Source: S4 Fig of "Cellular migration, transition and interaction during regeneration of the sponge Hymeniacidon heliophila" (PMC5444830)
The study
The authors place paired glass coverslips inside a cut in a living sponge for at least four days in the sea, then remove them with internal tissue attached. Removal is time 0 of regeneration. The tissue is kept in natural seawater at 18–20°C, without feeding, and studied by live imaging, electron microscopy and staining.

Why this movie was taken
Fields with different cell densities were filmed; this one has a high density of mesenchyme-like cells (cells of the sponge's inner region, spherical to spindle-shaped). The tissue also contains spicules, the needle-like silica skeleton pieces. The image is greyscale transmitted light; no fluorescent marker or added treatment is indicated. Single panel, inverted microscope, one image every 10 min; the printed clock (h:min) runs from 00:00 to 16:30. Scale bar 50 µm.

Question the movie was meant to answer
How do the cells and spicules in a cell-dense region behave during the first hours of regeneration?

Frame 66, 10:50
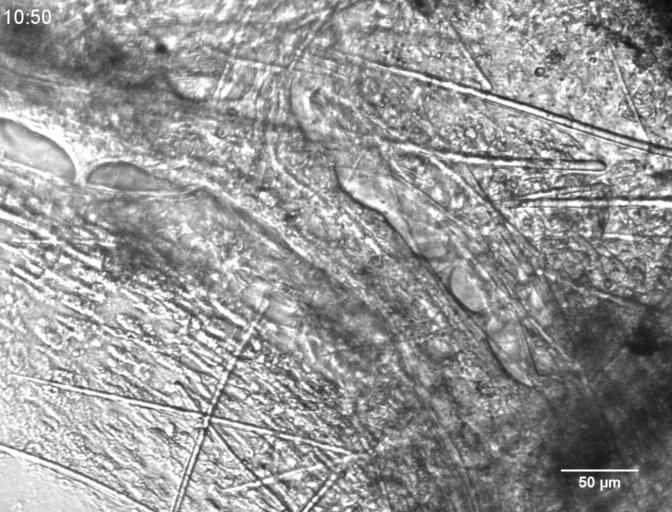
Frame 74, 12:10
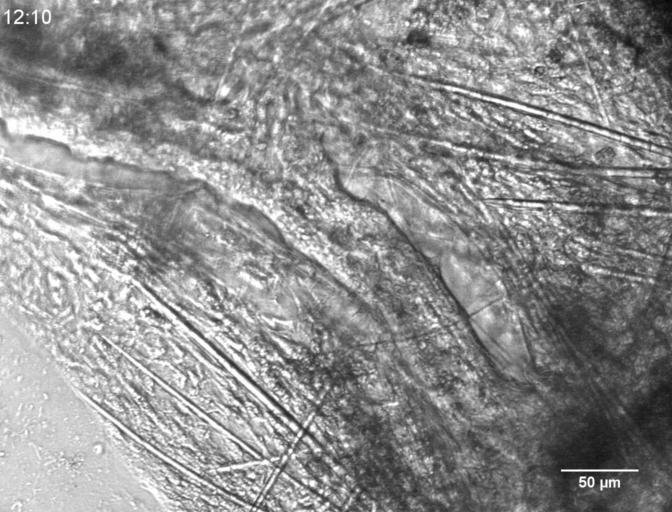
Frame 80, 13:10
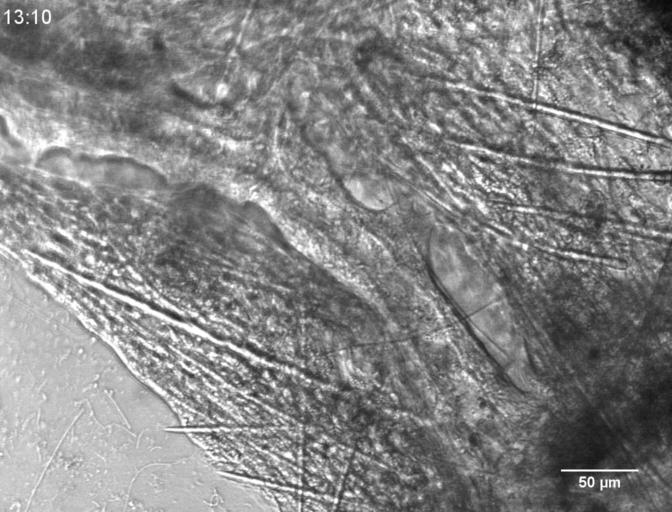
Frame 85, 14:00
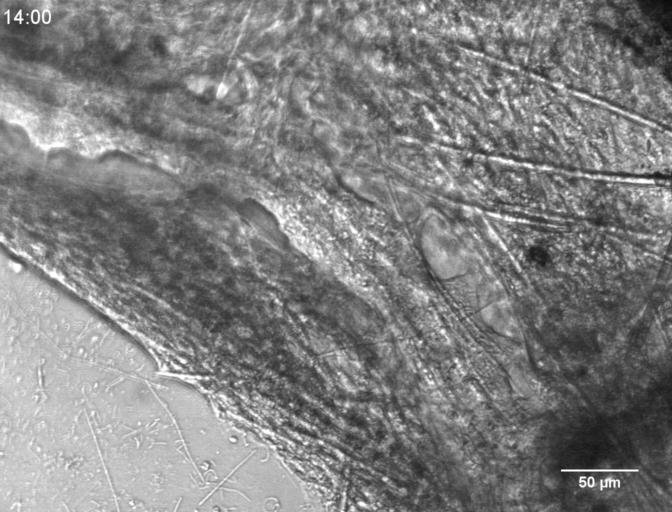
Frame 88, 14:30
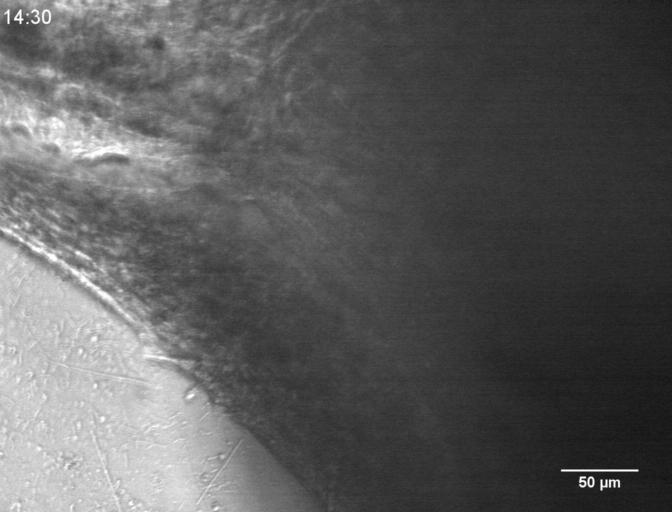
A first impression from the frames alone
A fluid space repeatedly divides into chambers with thin curved septa, then fuses. Seen: one gap becomes a row of rounded chambers by 10:50. It fuses by about 11:30, divides again around 12:50-13:10, forms a packed chain with thin curved partitions at 15:00-15:30, and ends mainly as one ellipse. Simple squeezing would narrow a tube; thin septa that vanish within 10-20 min look more like films or very flat cells between pressurised compartments. Inference: this could be canal or chamber formation by coalescing lumens, caught live. No lining cells are resolved.

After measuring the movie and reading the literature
Sponge gap pinched into bays, partly reopening
In one piece of healing sponge, a clear gap was pinched into rounded bays in three episodes and fully reopened after only one of them, and the movie cannot show whether the bays are sealed chambers or a canal being built.

What cannot be settled comes first. One focal plane, no membrane dye and no tracer mean that sealing of the bays, cellular lining and the forces at work are untested. No other opened movie provides a test: 0 of 5 contains a comparable gap.

The movie shows a thick cord of tissue bordering two pale gaps. In the right gap, rounded bays appear in three episodes between frames 61 and 97. The first opens again by frames 70-73. The second runs into the third. In the third, grainy tissue fills about 58 µm of the gap at frame 87 and largely withdraws by 90-93, yet a second compartment still lies beside the main ellipse at the end. Clear reopening therefore follows one of three episodes, which is narrower than repeated division and fusion.

The reader's description also needs correcting. A straight apparent partition is a fixed line, found at the same place in 42 of 56 frames and continuing into the cord. Most dividers are notches or broad tongues of the cord-side edge; thin curved lines are clear in two periods only. The gap is there from the start, and notches precede frame 63. The other gap is pinched six times by eye, but tracing confirmed only one.

My best explanation is that the tissue edge advances and withdraws into a pre-existing gap or old canal. The continuity of the dividers with the cord is seen; adhesion and tension are inference. I first leaned on recurring pinch sites. The count is weak: 11 of 40 detections lie near 140 px and 5 of 40 near the fixed line, those five being one event, while 24 of 40 lie elsewhere. I no longer treat pinning as established. Contraction of a surviving lined canal is the main rival; folds or focus changes also remain possible. Coalescing lumens building a canal is less likely but not excluded.

The paper presents this movie as mass displacement of cells and spicules. Fig 8 leaves the gaps unlabelled, and no pinching was found in the text read. The nearest paper opened shows canal narrowing and widening in a freshwater sponge over about 40 minutes. What may be new is local pinching into a row of bays in a regenerating explant, seen in one movie. The 5 µm optical layers mentioned in Methods would be the first data to check.

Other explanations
(a) Contraction of a surviving lined canal, about 27%. For: Ephydatia canals narrow and widen within a cycle of about 40 min (PMC9287330); endopinacoderm is present in these cultures (Fig 4C). Against: local and largely one-sided change, no measured rhythm, no lining or flow seen. It can overlap with the best explanation.
(b) Pressurised lumens splitting and coalescing, as in canal or chamber formation (the reader's inference), about 10%. For: rounded bays, thin curved lines at 67-69 and 93-94, a large ellipse at the end. Against: the gap is present from time 0, most dividers are tissue tongues, full reopening follows 1 of 3 episodes, and a second compartment remains. Sealing untested.
(c) Folds, flaps or focus change over one continuous space, about 13%. For: one plane, out-of-focus spicules crossing, and the filled zone at 87 could be an overlying sheet. Against: sharp notches continuous over several frames.
(d) Choanocyte chambers, near 0: bays are about 16-98 µm long by eye, so size alone does not exclude them, but they are smooth, transient and lack the cell ring of Fig 3C.

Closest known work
Nearest opened: PMC9287330 (passages): Ephydatia muelleri canals narrow and widen in a two-phase cycle of about 40 min by contractile pinacocytes. Same: a sponge water space changes calibre over tens of minutes. Left as possibly new: local pinching into a row of bays in a regenerating Hymeniacidon explant, in one movie, with cause untested.
PMC4237394 (passages): Tethya wilhelma canal anatomy; exact canal contraction dynamics are known only indirectly.
PMC9798719 (passages): Halichondria explants dismantle and rebuild canals over days, fixed stages, some canals intact early; no live pinching.
Abstract openings only: PMC8445475 (lumen coarsening theory), PMC11883242 and PMC1502136 (sponge contractions).
PMC5444830: source paper, opened.

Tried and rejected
Texture segmentation: interior too like tissue. Automatic wall tracing: partly usable on the right, mostly failing on the left, so no area curve or synchrony test. Preferred pinch sites and pinning at the fixed line: claimed in my first report, withdrawn as established because 24 of 40 detections lie elsewhere and the left-gap positions by eye also vary (about 55 px in 38, 85 in 46-48, 80 in 66-68, 40 in 81-82). 'Division as frequent as fusion' was uncounted and is withdrawn. Synchrony of the gaps at 66-67 rests on one episode and is not claimed.

